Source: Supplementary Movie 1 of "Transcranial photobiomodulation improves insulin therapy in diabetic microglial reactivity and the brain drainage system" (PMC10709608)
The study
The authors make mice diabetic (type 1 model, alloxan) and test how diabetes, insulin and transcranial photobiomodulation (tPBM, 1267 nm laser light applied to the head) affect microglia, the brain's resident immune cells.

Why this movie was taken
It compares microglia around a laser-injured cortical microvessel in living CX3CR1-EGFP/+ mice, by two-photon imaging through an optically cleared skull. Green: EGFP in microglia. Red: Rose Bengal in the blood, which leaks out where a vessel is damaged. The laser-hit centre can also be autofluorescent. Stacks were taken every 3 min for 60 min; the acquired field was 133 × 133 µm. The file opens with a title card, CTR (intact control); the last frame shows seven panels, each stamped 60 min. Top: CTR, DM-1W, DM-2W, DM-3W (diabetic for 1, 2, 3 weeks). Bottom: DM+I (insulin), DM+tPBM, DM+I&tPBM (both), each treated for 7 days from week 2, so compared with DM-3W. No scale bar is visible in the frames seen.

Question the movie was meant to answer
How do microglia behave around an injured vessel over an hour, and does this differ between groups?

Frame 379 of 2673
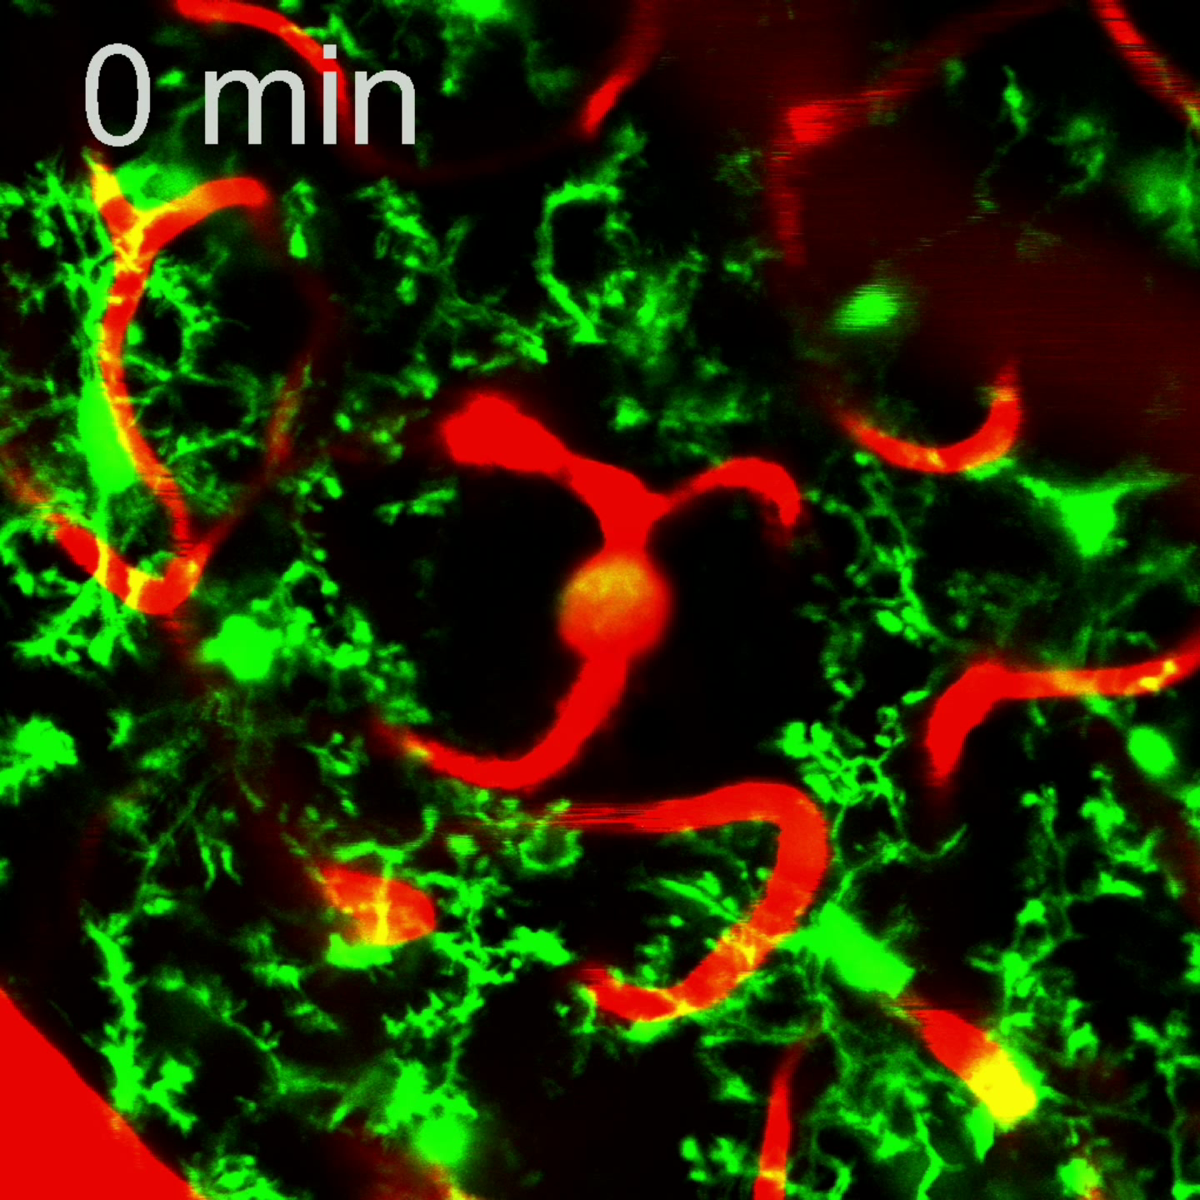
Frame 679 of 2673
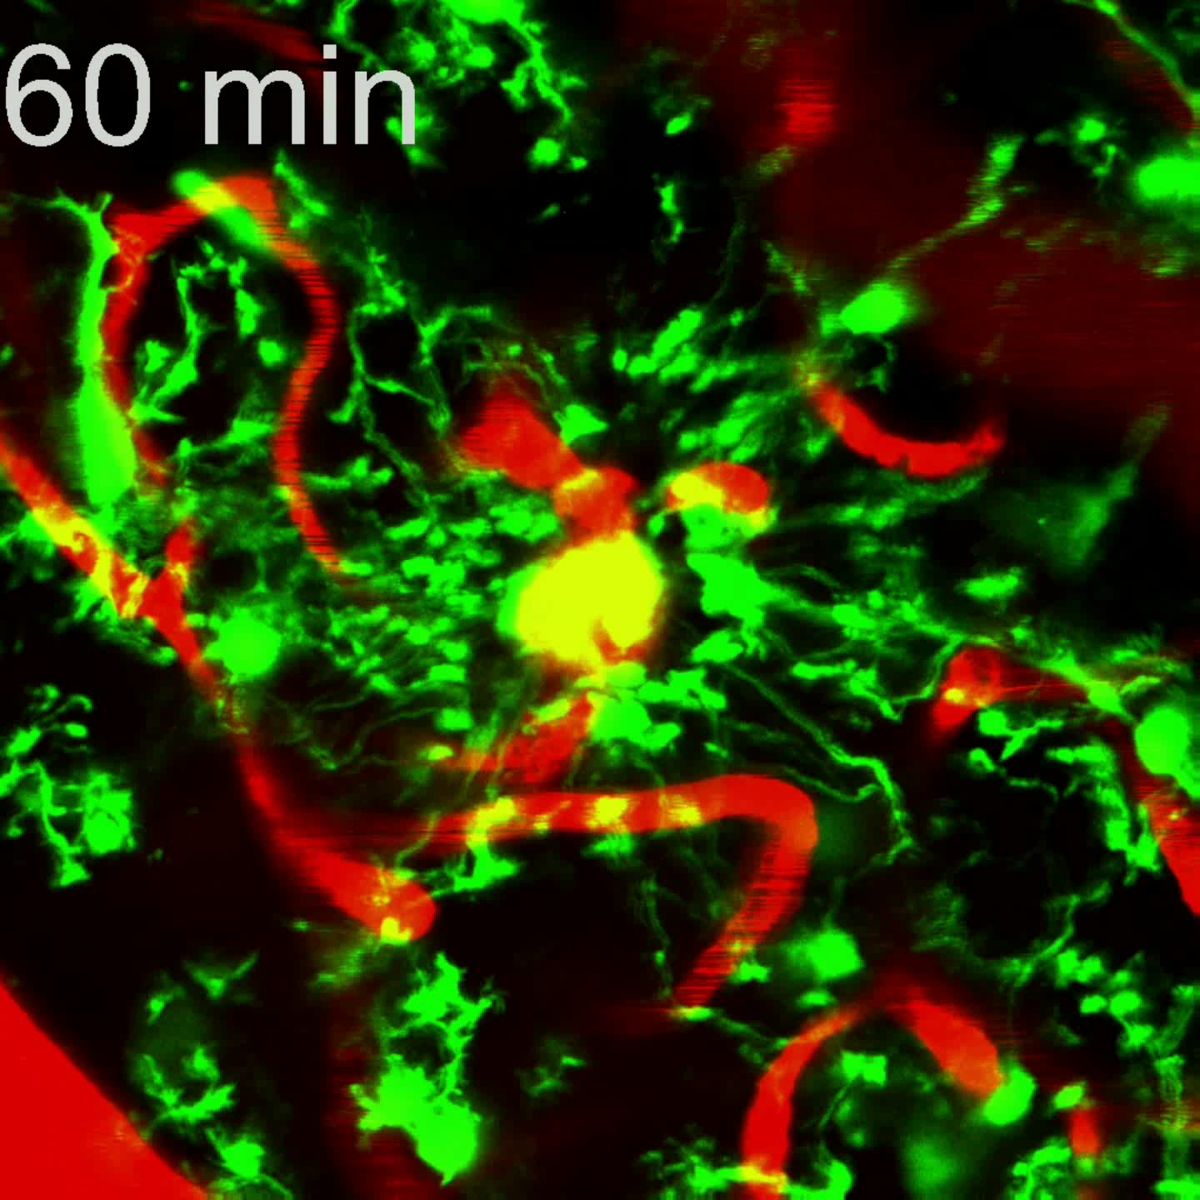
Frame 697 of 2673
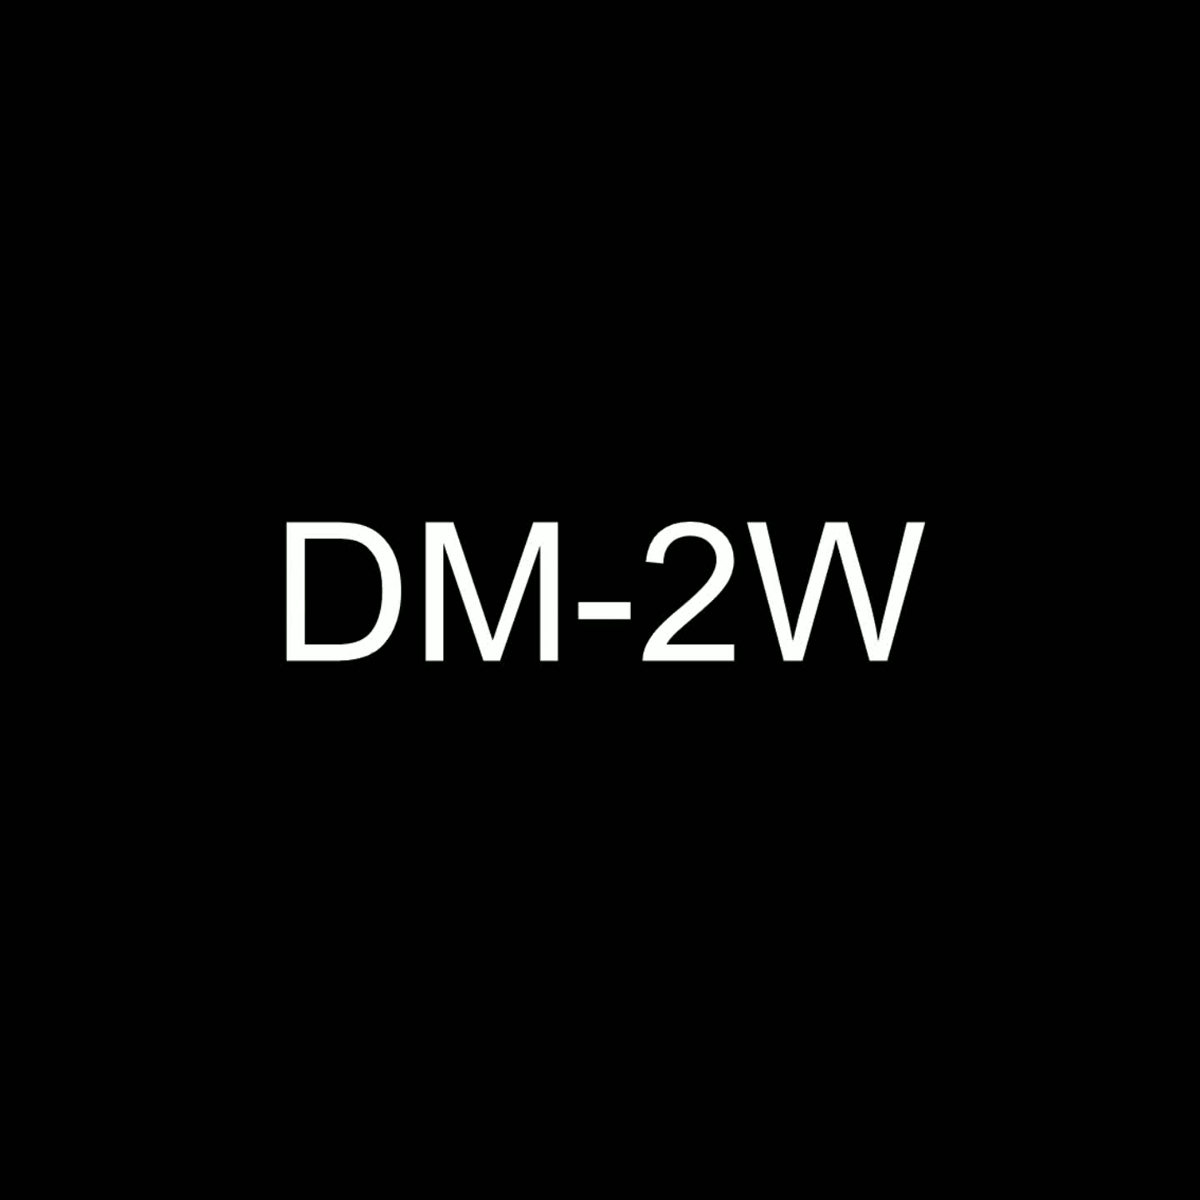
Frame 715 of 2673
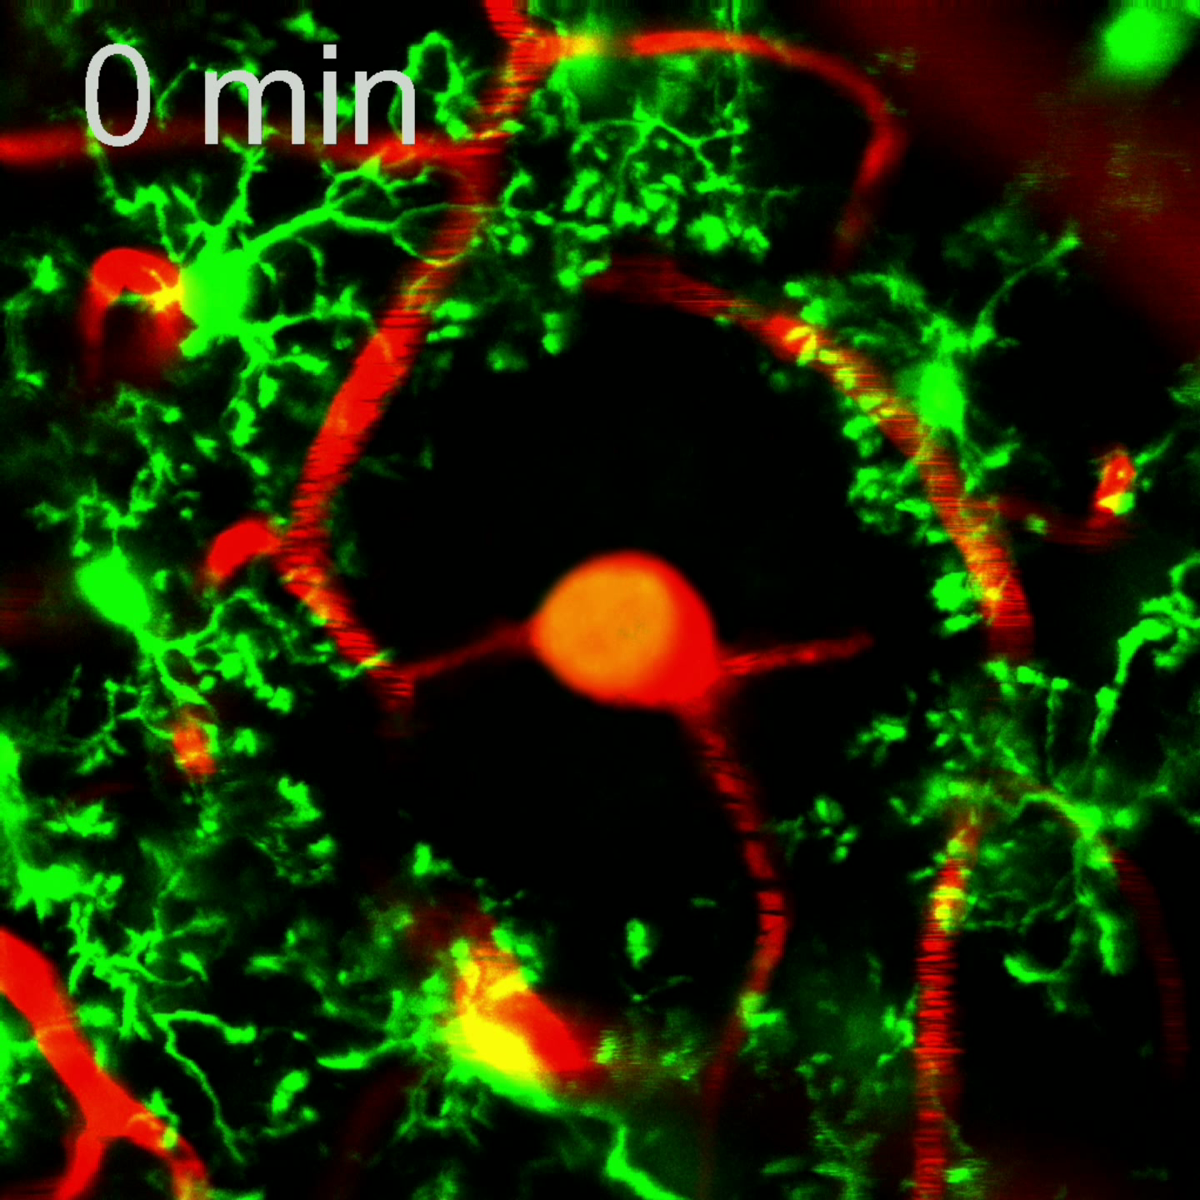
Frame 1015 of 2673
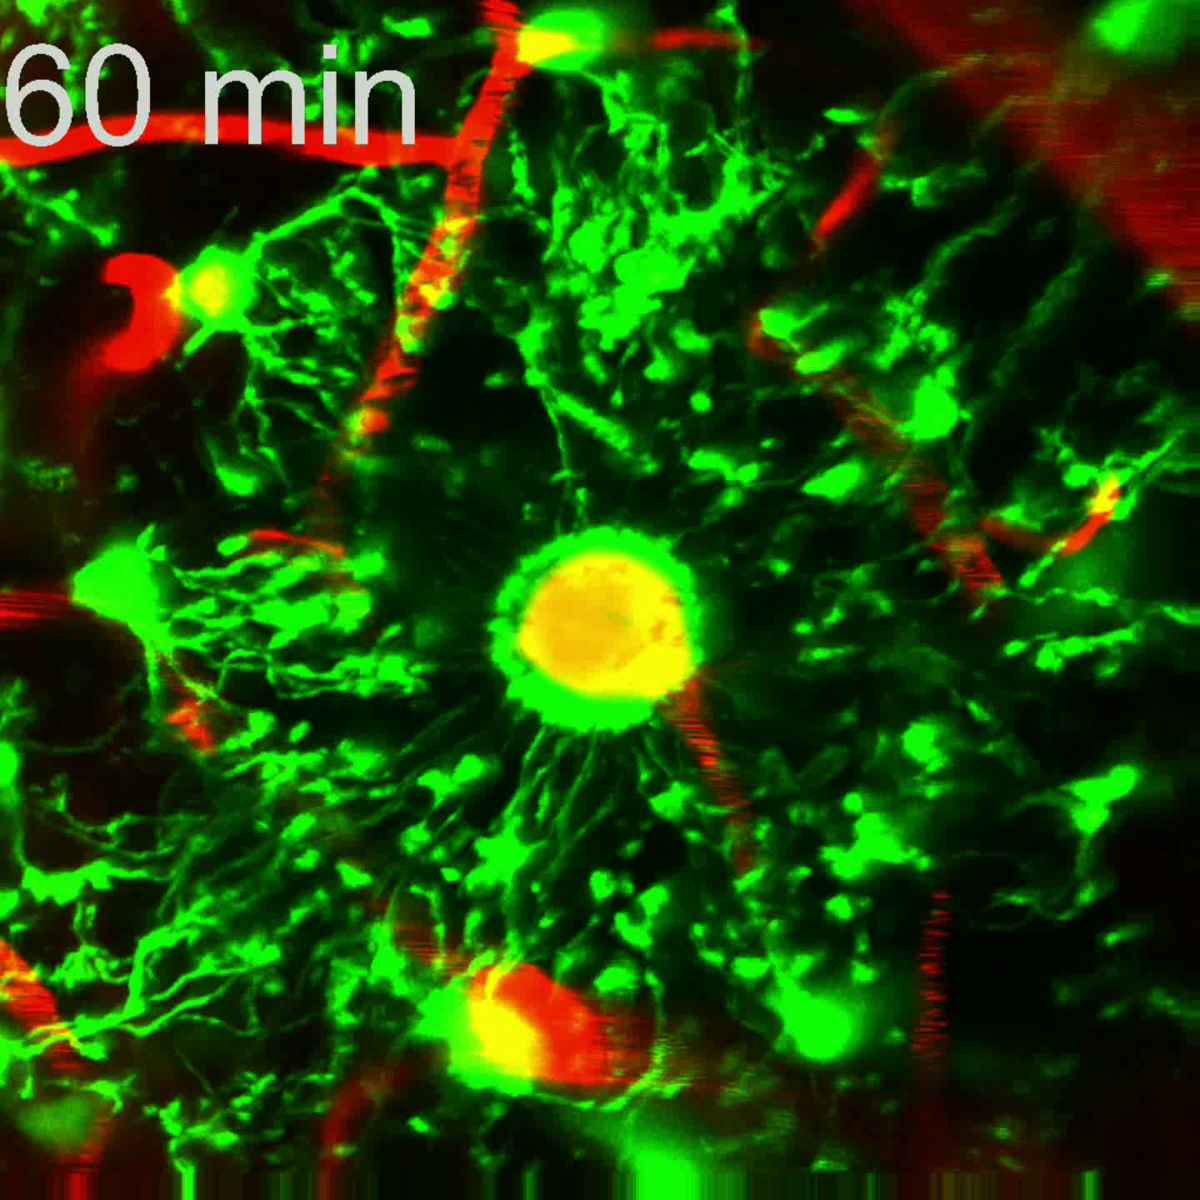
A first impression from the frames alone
Microglial processes reach the damaged capillary's arms before its burnt core, as if the vessel wall were a guide rail. In five animals EGFP overlaps the Rose Bengal-filled arms close to the burn while an EGFP-poor gap still surrounds much of the core. DM-1W at 18 min is the clearest: overlap patches run up the lower arm almost to the core while the lateral fronts are still well outside. In DM-3W one vessel-hugging cell extends along the capillary, and the last-frame bright caps include the vessel-core junctions. Damaged cells are known to draw processes by purinergic chemotaxis; the inference is a second, contact- or endothelium-derived cue along the basement membrane or endfeet. This would make the leaking neck, rather than the debris core, the first target. Arms also lie nearer the zone margin, and projection can fake contact.

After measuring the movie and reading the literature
Damaged capillaries do not consistently steer microglial processes
Microglial processes overlap some laser-injured capillaries early, but measured against tissue beside the vessel only 4 of 14 vessel arms in 7 filmed mice were covered sooner on average, so these images do not support the vessel acting as a guide rail.

Two tests this idea needs cannot be made here. Contact in three dimensions needs raw stacks, and process speed on and off the wall was not tracked. The projected version of the test came out against the idea.

After a laser burn in a capillary, microglia send processes inward across an empty ring. The first reader saw EGFP over the capillary's arms before it reached the core and proposed the wall as a guide rail. The overlap is real and is not dye bleed-through, and the DM-1W lower arm is plainly speckled by 18 min. But the arms cross the ring, so an inward front must lie over them before it reaches the centre. The useful comparison is with tissue at the same distance beside the arm.

Averaged up to core contact, 4 of 14 arms in 7 animals were covered more than radius-matched flanks, and 2 of 7 animals had a positive mean. The median difference was slightly negative at all three thresholds. Against the arm's own shape rotated nearby, 3 of 13 were ahead, and none exceeded 95% of all rotations. The healthy control's main arm was bare at 18 min with flanks 20% covered; with insulin an arm was bare at 30 min with flanks at 34%.

Some measurements favour the first reader. Six arms in four animals lead briefly. Arm-core junctions fill 3-9 min early in 5 of 14 cases, all in the three untreated diabetic animals. In DM-3W the vessel further out is far more covered than tissue, but a microglial body lies on it from the start. With one injury per group, found after the fact, these do not establish a diabetic effect, and a further DM-3W animal in Fig. 4a appears to keep bare arms to 60 min.

Seen: overlap, and no consistent lead. Untested: why particular arms lead or lag. Cell placement and depth are inferred. In DM+I, a cell at a vessel branch sends its processes off the vessel, so a vessel position does not compel travel along the wall.

The paper measures radial closing averaged over direction and does not make this comparison. The nearest paper opened, PMC8421455, reports that capillary-associated and parenchymal microglia both respond to laser injury. Nothing new of substance is left beyond this negative comparison, which applies to these seven injuries only.

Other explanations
1. Vessel-associated microglia extend locally and produce the DM-3W lower-left lead. For: soma on vessel at 0 min. Against as a rule: DM+I. Likely for that one arm (about 60%); untested elsewhere.
2. A long damaged segment is itself an attractant source (DM-1W): early coverage, wide arms. Against: DM+I and DM+I&tPBM arms stay bare; averaged over time DM-1W lower only equals its controls (0.212 vs flank 0.199 and rotated 0.222) and DM-1W upper is below them. About 15%.
3. Contact or endothelium-derived second cue along the wall. For: the transient leads. Against: most arms equal or lag, including the healthy control. About 5%.
4. Vessels delay or exclude processes, or simply occupy slab volume and lower projected coverage. For: negative median difference. Not established: p depends on threshold, arms are not independent. About 20% for a real delay.
5. Diabetes-specific vessel preference. For: early junctions only in 1W, 2W, 3W. Against: post hoc, one injury each; a further DM-3W animal in Fig. 4a keeps bare arms (by eye). About 5%.
6. Dye bleed-through: excluded for the arms.

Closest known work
Nearest opened: PMC8421455, capillary-associated microglia: about 30% of microglia have somata on capillaries, and both these and parenchymal microglia send processes to a laser injury. Same: vessel-hugging cells respond. Differs: no on-wall versus off-wall comparison in the passages read. Left as new here: only a negative projected comparison.
PMC12904584 (opened): endothelial nucleotides act on microglial P2Y12 and microglia enwrap leaky capillaries; same idea of the wall as source, but infection and whole-cell migration.
PMC6060065 (opened): same window technique, microglia after laser ablation inside the cortex.
PMC4743790 (Lou 2016; not available): P2RY12-dependent closure of the injured barrier, known only through citations in checks.
Not opened: Grossmann 2002 (cited; title: juxtavascular microglia migrate along microvessels in early postnatal development); Taylor 2018 (cited; diabetic microglia respond poorly to vascular injury).

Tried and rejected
The first comparison, arm against everything else in the ring, suggested a strong lead in 1W and 3W, but mixes in sectors with no nearby cell. Lead-tip distance favours larger masks, so coverage was preferred; by lead tip the 1W lower arm (9.1 vs 11.2 µm at 12 min) and 3W arm (8.4 vs 11.2 at 15 min) led. The lead of 3-4 µm in the 1W upper arm at 9-12 min rests on few pixels. An outlying CTR mask (-5°) was excluded; short stubs were kept. DM+tPBM lower had no usable local rotation; against all rotations it ranked 0.83. Coverage of unconnected vessels varies (0.08-0.50), and in DM-2W exceeds the same rings (0.43-0.50 vs 0.28-0.37), so overlap with vessels can be high without injury.
Corrections to my first version: 10, not 9, of 13 arms were at or below the local rotated median; 8, not 7, junctions were late or never; transient leads on the DM-1W upper and DM-2W right arms had been left out; thresholds change the counts slightly.

